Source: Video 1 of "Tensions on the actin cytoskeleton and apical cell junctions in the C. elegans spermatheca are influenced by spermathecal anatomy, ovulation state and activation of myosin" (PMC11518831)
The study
The authors use a femtosecond laser to cut actin fibers or apical cell junctions in the spermatheca, the contractile tube of the hermaphrodite where oocytes are fertilized. They film what follows and compare control animals with animals depleted of contractility regulators by RNAi.

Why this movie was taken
It is one of two movies cited for cutting basal actin fibers in animals expressing ACT-1::GFP (green, labels actin) in the spermatheca. The fibers lie on the outer, basal surface of the cells; in the central cells they run around the circumference of the tube. Cut fibers were tracked for up to 30 s after ablation. The file has 31 frames in a single panel, with no printed clock or scale bar; the frame interval is not stated. The movie has no caption, so the RNAi treatment and whether the spermatheca holds an embryo are not certain.

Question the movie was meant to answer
What do the GFP-labelled actin fibers do at and around the cut site after the laser cut, and over what time?

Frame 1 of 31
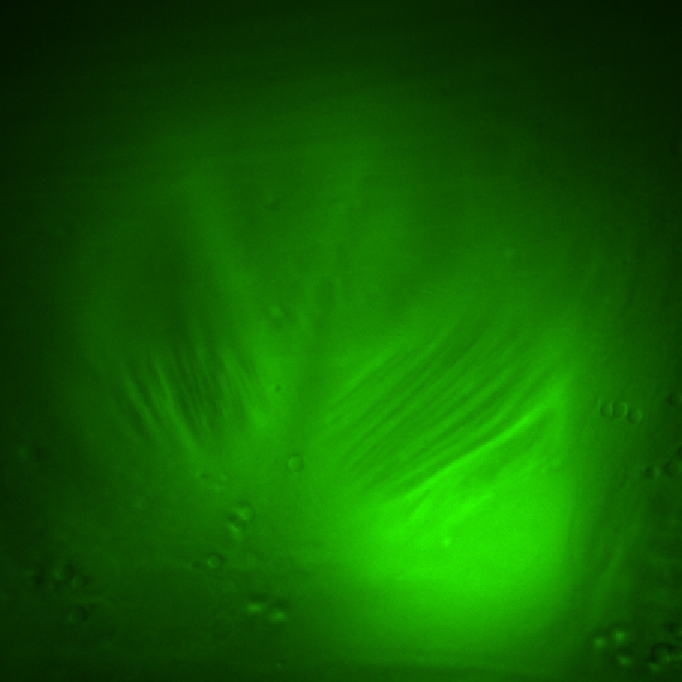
The spermatheca is a contractile tube built from a single layer of myoepithelial cells, and here it is caught with its basal actin fibers intact. Each cell carries parallel actomyosin bundles resembling stress fibers. From other work, these bundles form when the first oocyte stretches the wall and are then kept through later ovulations, so such well-aligned bundles suggest that this tube has already ovulated (PMC6473838). Stretch and calcium release activate myosin through myosin light chain kinase, strong in the central cells, and Rho/ROCK, and the bundles shorten to squeeze the embryo into the uterus. Integrins are expressed here, but whether they anchor the bundles had not been studied when that review was written (PMC6473838).

ACT-1::GFP shows one broad array of closely spaced, nearly parallel fibers and, across a gap with few resolved fibers, a second, shorter array running at a different angle. These probably belong to different cells on a curved wall, only part of which lies in focus. The thickest fiber, at the edge of the larger array, probably bundles more actin. Alignment suggests tension but cannot measure it; the laser cut can. If myosin pulling or wall stretch loads a fiber, its severed ends should spring apart, at a speed set by tension relative to drag and by its attachments. Neither RNAi treatment nor embryo occupancy can be judged here.

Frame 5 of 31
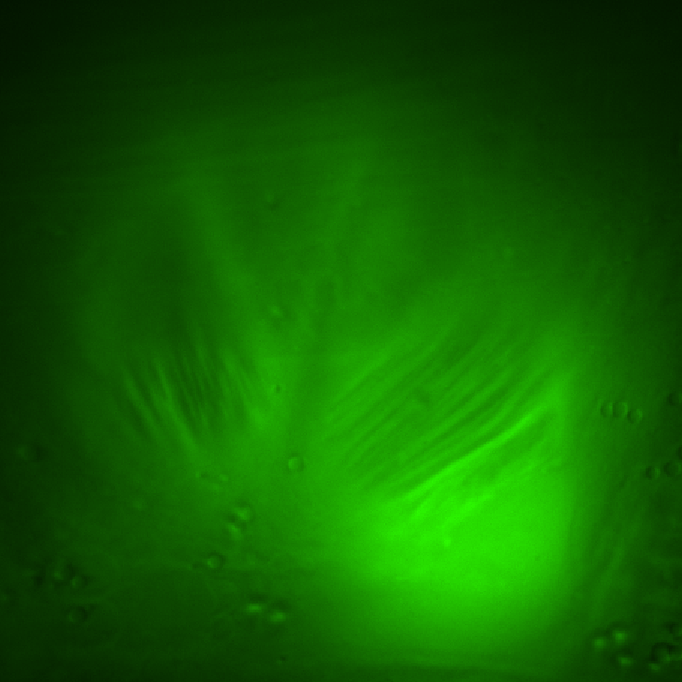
The laser cuts one or a few basal actin fibers in the larger array, and the severed ends spring apart along the fiber axis. Frame 2 is still intact; at frame 3 a narrow slit crosses the fibers, and by frame 4 it has opened by about 40% along them and darkened. At frame 5 the break is only slightly longer, so the fastest opening is over within a frame or two.

A gap that widens along the fibers is what loaded fibers should do when severed: stored tension pulls the stumps apart until drag, adhesions and crosslinks to neighbouring fibers hold them. The cut fibers therefore probably carried some tension. A laser still firing between frames 3 and 4 could also enlarge the break, so continued opening afterwards would be stronger evidence. The recoil is small, shorter than the distance between many neighbouring fibers, and the surrounding fibers, including the thick bundle, remain continuous. The damage is local, and the array still spans the cell.

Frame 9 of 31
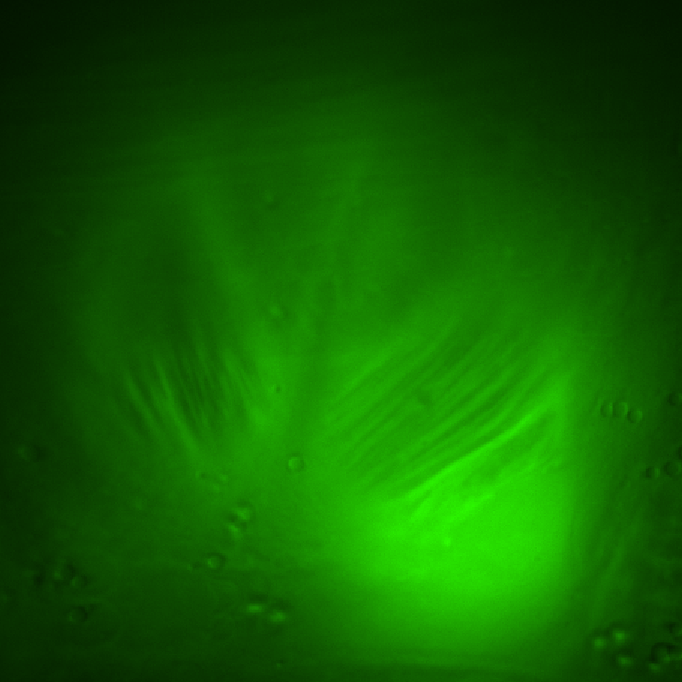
The severed actin fibers keep drawing apart, but much more slowly than just after the cut. Between frames 5 and 9 the break in ACT-1::GFP lengthens slightly along the fiber axis, while its extent across the fibers stays the same. Opening in one direction only suggests stumps being pulled back along their own length, with drag and attachments now taking up most of the load. A bleached patch on intact fibers would have no reason to stretch this way, so severing becomes more likely.

The uncut fibers, including the thick bundle, stay continuous. The whole field creeps slowly in roughly one direction, by less than a tenth of a fiber spacing, probably as the worm or stage settles. The break has not visibly refilled with actin and no bright rim has formed around it, so repair is not evident yet.

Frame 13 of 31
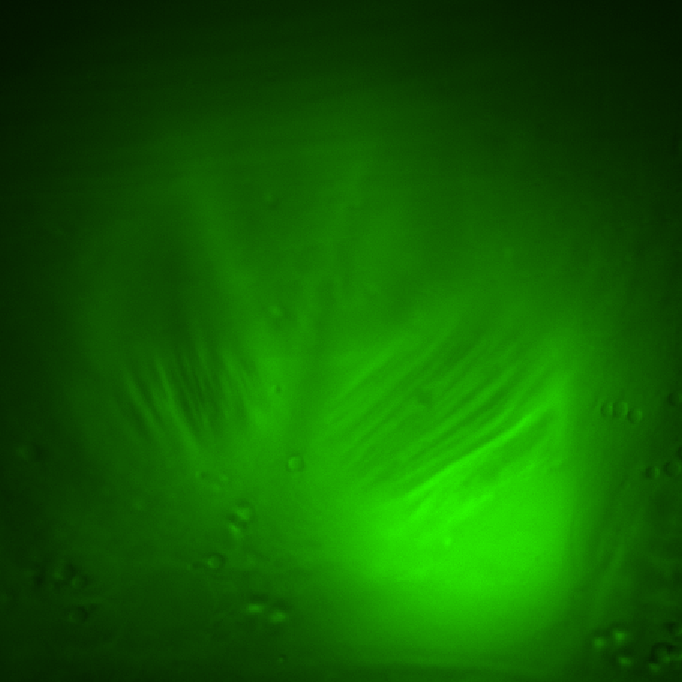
The severed fibers finish their slow recoil in this interval. The break in ACT-1::GFP lengthens a little more along the fiber axis and by frame 13 is roughly three-quarters longer than the first slit, while its extent across the fibers has hardly changed since frame 4. A fast opening followed by a slow creep is the pattern of a viscoelastic cable: in cultured cells, severed stress fibers retract toward a plateau at a rate set by elasticity against internal drag (PMC4559901). The stumps here have moved only a short way, so tension was modest, attachments were firm, or both.

The uncut fibers have not snapped. The one next to the thick bundle has moved slightly closer to it, which could be load redistributed from the cut or gentle movement of the curved wall. In other epithelia, laser wounds can trigger calcium entry and myosin contraction, but neither array visibly shortens here.

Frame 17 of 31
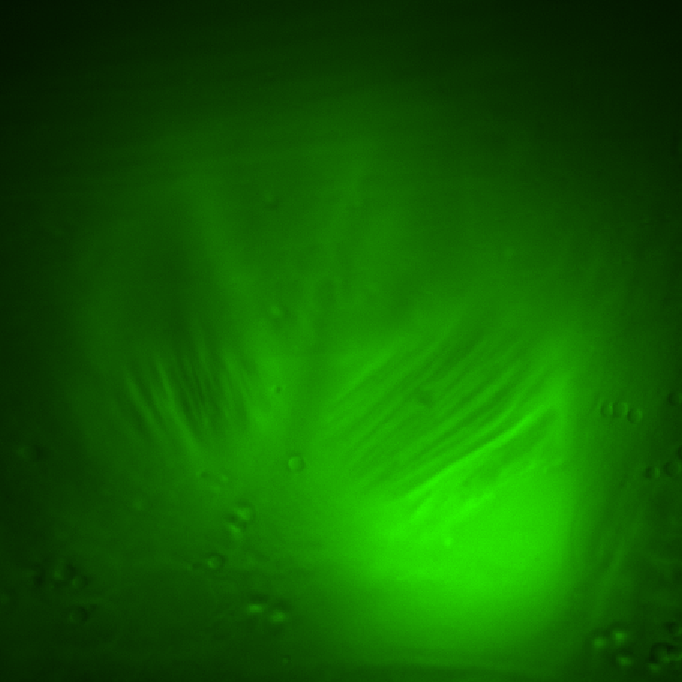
The cut fibers have reached mechanical balance. Between frames 13 and 17 the break in ACT-1::GFP stops lengthening, so whatever pull remains in the stumps is now matched by their attachments and by neighbouring fibers. The thick bundle and the second array do not visibly shorten, and there is no sign of a delayed, wound-triggered contraction.

The break also stays as dark as before, so little actin has been rebuilt there. Monomeric actin diffuses through cytoplasm within seconds, but actin in stress fibers of cultured cells is typically replaced over minutes. A severed fiber awaiting repair is therefore expected to stay dark over this interval. Darkness alone would also fit bleaching, but the earlier lengthening of the break along the fibers favours a cut.

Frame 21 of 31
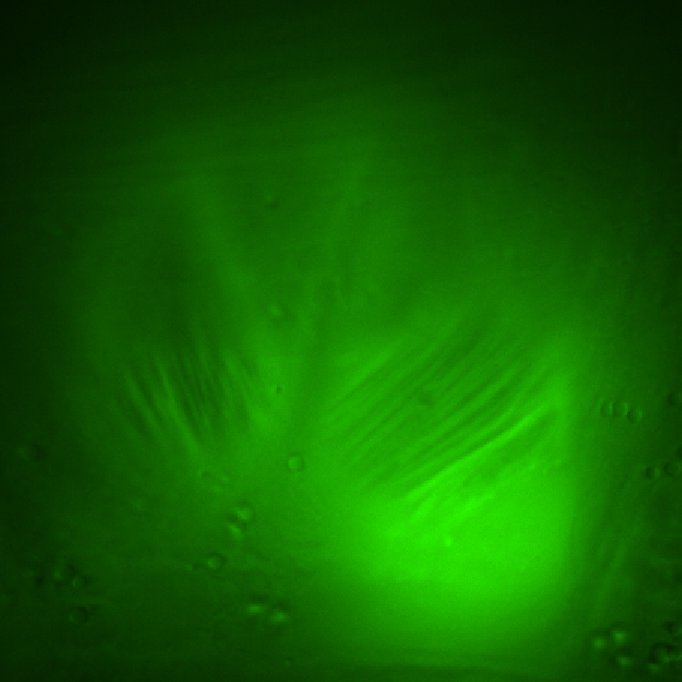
The spermathecal wall remains mechanically quiet near the cut, with the break in ACT-1::GFP neither lengthening nor closing through frame 21. The stumps therefore still sit where recoil left them, probably held by adhesions and crosslinks to neighbouring fibers.

The uncut fibers are not completely still: the one beside the thick bundle has continued to edge toward it by a small fraction of their spacing, while both remain continuous. This may be slow redistribution of load around the cut or gentle deformation of the curved wall. Neither array visibly shortens. From other work, calcium signals and actomyosin contraction drive embryo transit over minutes, so a short quiet period cannot show whether the tube is empty, occupied between contractions, or depleted of a contractility regulator. No actin has visibly gathered at the break, so repair is not evident yet.

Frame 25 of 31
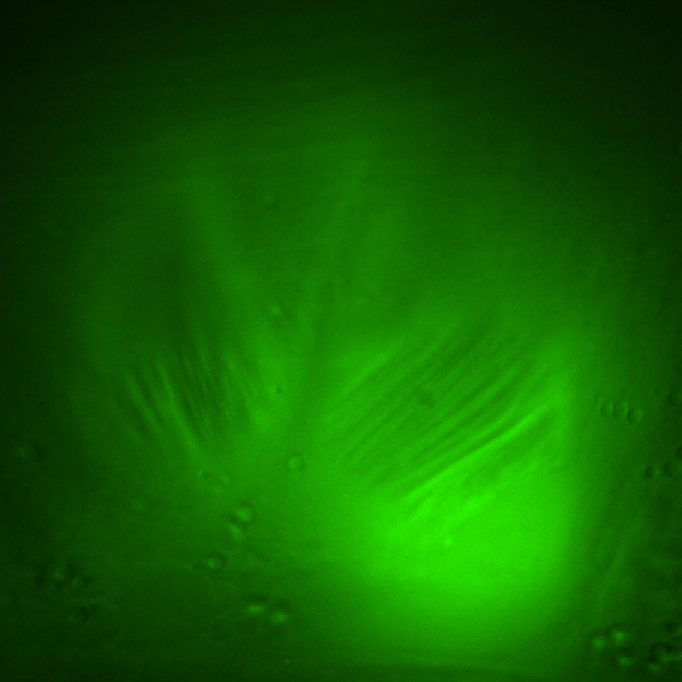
The cut fibers hold their recoiled position from frame 21 to frame 25: the break in ACT-1::GFP does not lengthen along the fibers and does not fill, so there is still no renewed recoil, wound contraction or actin repair.

The edges of the break are changing a little. The dark zone begins to merge sideways with the groove beside it, and on one side the fiber pattern right next to the break is much less distinct than before the cut, while fibers farther away keep theirs. The stump there may be splaying or losing filaments, or it may be tilting out of focus; the movie cannot tell these apart. The cell has not collapsed, and the diffuse ACT-1::GFP around the fibers shows no sudden loss, as might follow if a ruptured membrane let soluble actin escape. The laser therefore probably left the cell largely intact, though out-of-focus light from deeper tissue could hide a modest leak.

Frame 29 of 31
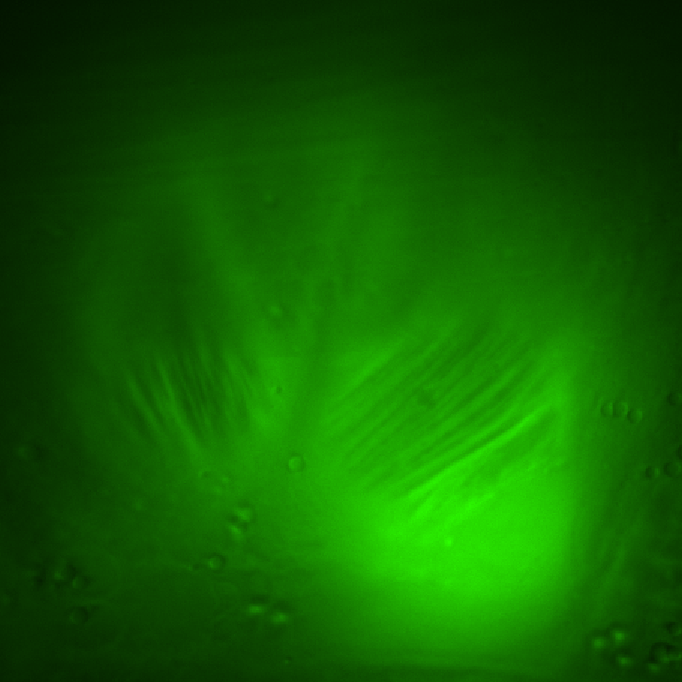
The cut fibers stay at their recoiled length between frames 25 and 29, with no new pulling apart and no visible repair. The dark zone has spread slightly sideways, joining the groove beside it, as the adjacent fiber now lies a little farther from the break; slow tissue or focus drift could do this as well as lateral relaxation of the array. The thick bundle and second array do not visibly shorten, so the wall is still not contracting.

With the movie almost over, the recoil can be read as one small event: a quick opening over the first frames after the cut, a slow creep to about frame 13, then a plateau. Modest tension, firmly anchored stumps or a partial cut could each limit it. If the laser removed only some filaments in a bundle, the survivors would carry load and keep the gap short. Without a known frame interval or scale, neither recoil speed nor tension can be calculated.

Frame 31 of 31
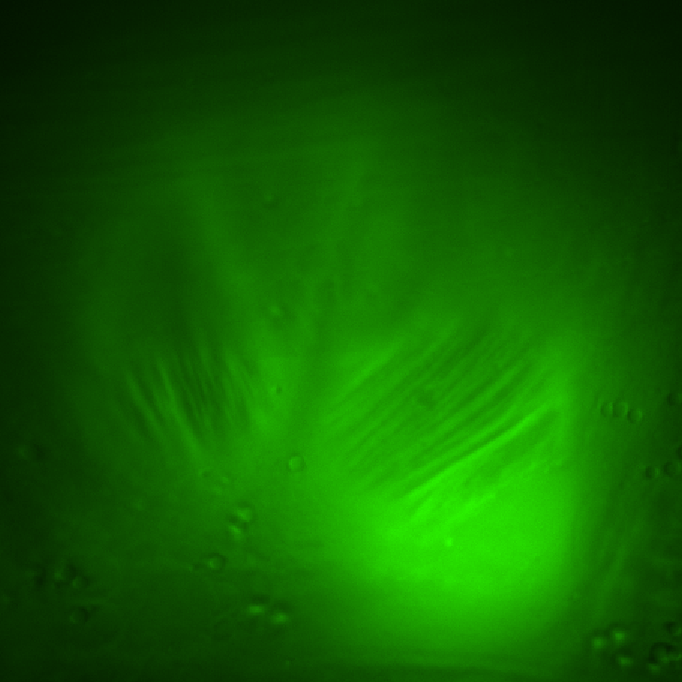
The cut actin fibers end the movie in the balance they reached after recoil, with no further opening along the fibers and no clear refilling from frame 29 to frame 31.

Over the whole movie, then, the basal fibers respond with a local break that appears at frame 3, opens quickly by frame 4, creeps to about frame 13 and then holds at roughly 1.7 times its first length. No visible contraction or repair follows. The recoil shows that the cut fibers probably carried some tension, and its small size shows that the load was modest or the stumps well held. The rest of the array stays continuous, with only slight shifts in fiber spacing. For a contractile tube, such parallel fibers would probably let a cell keep squeezing despite local damage.

How much of the limit comes from low myosin activity, an unstretched wall, firm anchorage or a partial cut remains open. Cutting identified control and contractility-depleted animals under the same conditions would help separate these.

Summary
The spermatheca is a tube of contractile cells that takes in an oocyte, holds it during fertilization and squeezes the embryo into the uterus. From other work, its actin bundles produce this force with non-muscle myosin, under calcium, myosin light chain kinase and Rho/ROCK control (PMC6473838). At frame 1, ACT-1::GFP shows two parallel fiber arrays, probably in different cells. Between frames 2 and 3 the laser cuts one or a few fibers in the larger array, leaving a narrow slit. The slit opens along the fiber axis by about 40% at frame 4, creeps to roughly 1.75 times its first length by about frame 13, and then holds to frame 31 without clear refilling. The thick neighbouring bundle and the second array stay continuous, and no visible contraction follows. The frame interval is unstated; if it is near one second, fast opening takes about a second and the creep about ten.

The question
The movie shows a small recoil that slows to a plateau: frame 2 is intact, frame 3 shows the slit, frames 4, 5, 9 and 13 show it lengthening, and frames 17 to 31 show it holding. Because the break lengthens along the fibers while its extent across them stays nearly constant from frame 4 to about frame 21, release of tension explains it better than bleaching alone, although laser damage continuing between frames 3 and 4 could add to the first step. Low tension, firm attachment, crosslinking to neighbours or a partial cut could each keep the recoil small. Nearby fibers do not snap, and no actin gathers at the break. In the companion movie of a basal-fiber cut, the gap is about twice as long and keeps growing to the end, but neither movie's treatment is identified, so this cannot be read as an effect of contractility.

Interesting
First, a thick actin bundle runs along one edge of the cut array, beside a zone of strong diffuse ACT-1::GFP. It may be a load-bearing bundle at a cell margin. I am confident it is there but unsure of its role; imaging it with a junction marker and NMY-1, then cutting it and a thin fiber in the same cell, would test this.

Second, the fiber beside this bundle slowly moves closer to it, narrowing their gap by about 15% from frame 1 to about frame 21. Load shed by the cut may be shifting the array, but slow movement of the curved wall or focus is also possible, so my confidence in the cause is low. Fiber tracking in rapid z-stacks with mock-irradiated controls would separate these.

Third, on one side of the break the nearby fiber pattern becomes progressively indistinct after the cut, while fibers farther away keep theirs. The stump may be splaying or disassembling, or leaving focus. I am moderately sure of the change but not its cause; z-stacks with a second actin marker or an actin-turnover probe would tell.

